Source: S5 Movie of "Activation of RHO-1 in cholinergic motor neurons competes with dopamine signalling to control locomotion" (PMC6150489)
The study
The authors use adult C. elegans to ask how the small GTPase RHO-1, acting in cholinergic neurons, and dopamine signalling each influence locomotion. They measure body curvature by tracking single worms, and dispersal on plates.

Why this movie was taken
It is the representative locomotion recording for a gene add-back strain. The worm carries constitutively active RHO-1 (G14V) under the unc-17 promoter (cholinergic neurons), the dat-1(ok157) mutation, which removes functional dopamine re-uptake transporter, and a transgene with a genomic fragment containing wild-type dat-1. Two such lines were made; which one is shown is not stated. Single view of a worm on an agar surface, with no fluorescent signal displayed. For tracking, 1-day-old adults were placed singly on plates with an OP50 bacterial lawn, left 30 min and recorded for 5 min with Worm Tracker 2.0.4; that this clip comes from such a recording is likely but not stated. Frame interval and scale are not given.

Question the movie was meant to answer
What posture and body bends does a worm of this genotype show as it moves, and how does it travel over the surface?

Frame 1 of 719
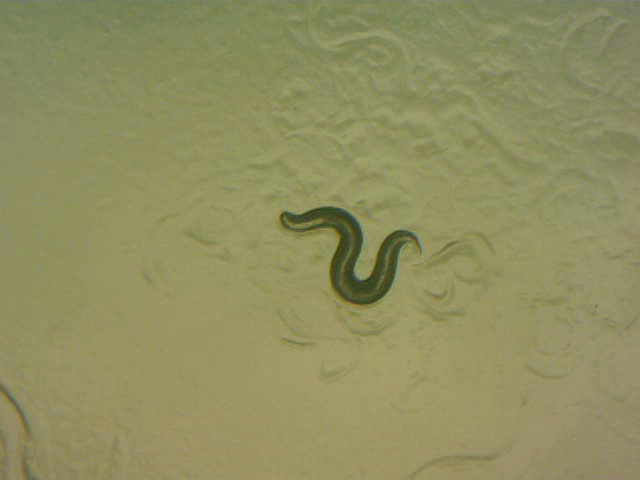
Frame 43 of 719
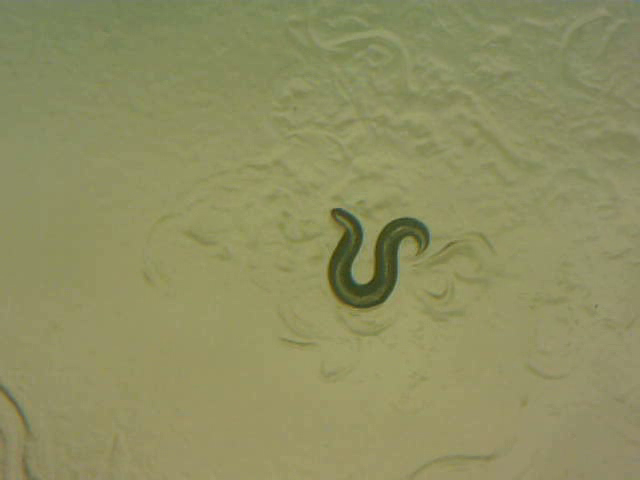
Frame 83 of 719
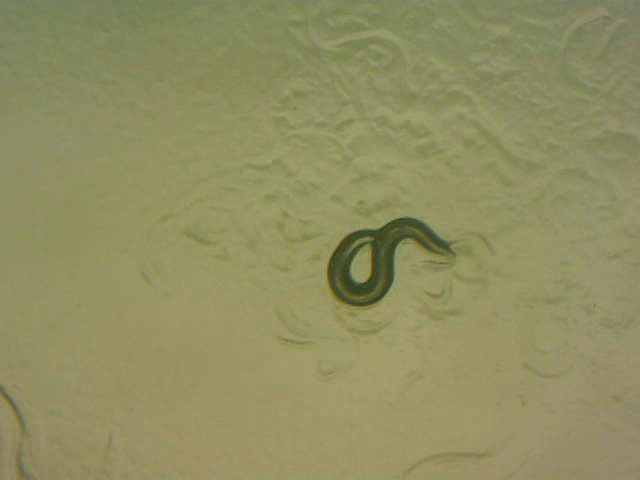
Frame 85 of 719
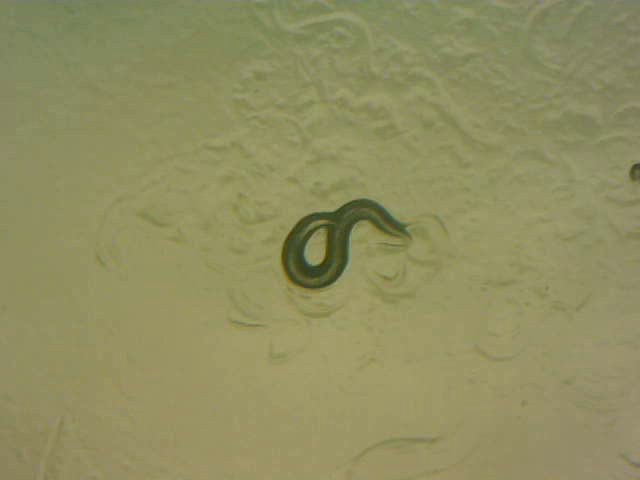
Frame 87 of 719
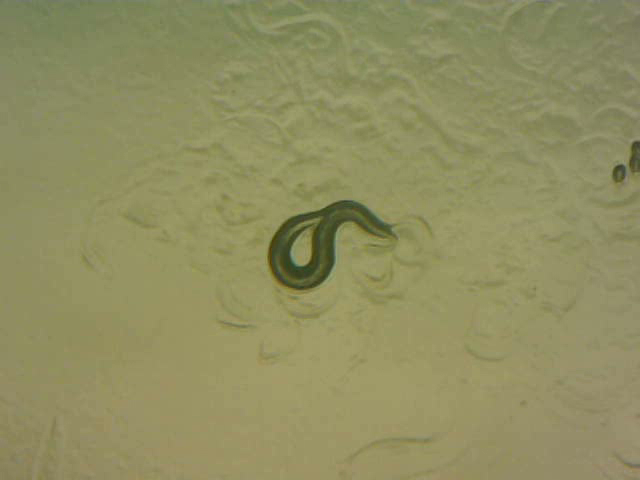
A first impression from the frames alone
Each reversal seems to shift the head into the next half-wave, which would set the direction of the next coil. The frames show the first reversal using up the neck bend and leaving the head in the midbody U, and that U becomes the first coil. The second reversal uses up that coil and leaves the head in the next bend, the oppositely signed arch, which becomes the second coil. Coil direction could therefore follow from how many half-waves a reversal consumes, with the head then failing to start a counter-bend. That differs from a random choice or a fixed dorsal or ventral bias. The neck bend at frame 1 has the sign this rule predicts for a preceding coil. The rule rests on two coils, so it is a hypothesis. It predicts that a one-half-wave reversal flips the next coil and a two-half-wave reversal repeats it.

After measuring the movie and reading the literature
Worm coils opposite ways after each backing-up
In one loopy worm, 2 of 2 backward crawls ended with the head in the next, oppositely signed body bend, which then deepened into a coil; whether backing up sets the coil's direction is untested, and much of the pattern follows from simple geometry.

First, what could not be tested. The rule predicts that odd counts flip the coil and even counts repeat it. S5 holds only two reversals, both odd, and no vulva was identified, so neither the even case nor the side of the body is tested in this strain. Cause is untested.

The usual picture is that a normal worm that backs up far follows with a deep turn to its ventral side (Gray et al. as cited in PMC4653917; PMC5030097). What is seen in S5 differs: one worm makes coils of both signs. After correcting stage jumps and fitting a midline to every kept frame, the bend boundary travels headward from 0.43 to 0.17 of body length in frames 1-61, and anterior curvature changes sign between 61 and 71. The first coil deepens that bend to about 1.1 turns. In frames 321-471 the boundary goes from 0.68 to 0.06, the sign changes again, and the second coil reaches about 1.2 turns the other way by 619. That is 2 of 2.

Two measurements go against the first reader. The first flip is not pure retracing: the mid-body has stopped by frame 61 after about 0.23 body lengths, and the head then swings up to 17.5 px off its old track. And weak counter-bends occur at the first restart (15% of kept frames in 131-211), though there the head is hidden.

In other movies, by eye and unblinded, 3 of 3 clear events agree: a repeat after about two half-waves with active RHO-1 alone (S2), a flip in the dop-1 strain (S8), and a repeat after a partial retreat in S11. A fourth event, the second reversal in S2, is withdrawn, because my reading and the tracker disagree on which end is the head. Wild type makes no coil. The cat-2 worm (S6), and late S8, leave coils and bend the opposite way without any reversal. So alternation of deep bends explains every flip, and only two weak repeats favour half-wave counting.

My best reading is geometry plus continuation: backing along one's own bends puts the head in the next bend, and the worm deepens it. The first half is nearly inevitable; the second is the biology. The source text passages and Figs 1 and 2 show unsigned mean curvature and dispersal, not coil direction. The nearest opened paper, PMC5030097, already links reversal, head swing and deep turn. What remains is a modest hypothesis, testable in the full five-minute recordings.

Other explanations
1. Plain alternation of successive deep bends, reversal incidental: about 25%. For: both S5 events fit it; S6 and late S8 alternate without a reversal. Against: only 2 weak events, S2 repeat (no preceding coil seen, compared with the starting head bend) and S11 repeat (arguably one interrupted coil).
2. Reverse causality, a head swing ends the reversal and sets the coil: about 12%. For: in S5 the body has stopped at 61 while the head still flips (61-81); the two reversals differ greatly in travel (about 0.23 body lengths by mid-body shift versus about 0.6 by boundary position, two different measures) yet both end at the sign change. Against: in reversal 2 the flip comes with continued boundary travel. Can coexist with the best explanation.
3. Random side each time: about 5%. 5 of 5 clear events would be 1 in 32, but scoring was unblinded and the rule partly geometric, so this is not a test.
4. Fixed ventral or dorsal side: <3%. One worm coils with both signs in S5 (measured) and in S8 (by eye); it would need to roll over, and no vulva was identified.
5. Artefact (stage jumps, head-tail swap, tracking): <2% in S5, where jumps are corrected and the flips are visible by eye.

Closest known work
Nearest, opened in passages: PMC5030097 (Broekmans 2016). Same: coils resolved as body-wave phase running backward in the reversal, then a head swing and a curvature pulse at re-reversal. Differs: wild type, large turns ventrally biased; the passages read do not predict turn side from half-waves consumed. Left as new: the same worm coiling with both signs after reversals, each coil taking the sign of the bend that held the head.
PMC7338056 (opened, passages): AIB-RIV reversal-to-turn transition, ventral-biased turns, timing depends on reversal duration; not sign by parity.
PMC4653917 (opened, passages): counts long and short reversals; cites Gray et al. that omega turns after long reversals go ventrally; its model draws the side at random.
PMC3046162 (opened, passages): loopy locomotion with active RHO-1 in cholinergic neurons; coil direction not in what was returned.
PMC3614513 and PMC3391229 (not opened; abstracts only): tyramine and the tight ventral turn; curvature wave generated at the head.

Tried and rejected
Automatic midline start failed for S8; a hand-drawn start gave too long a model and poor fits (median cost about 28), so S8 is by eye only. S2 and S11 fits follow the worm early (S2 to about frame 385, S11 to about 193) and then fail. A backward S2 fit (median cost 6.1) puts the head at the right-hand end in frames 423-605, where by eye I took that end for the tail up to about 513; I could not resolve this and withdrew the second S2 reversal as support. Retrace error for reversal 2 (5.9-22.5 px) is not usable, because its reference frame 301 is a tight self-overlapping coil.

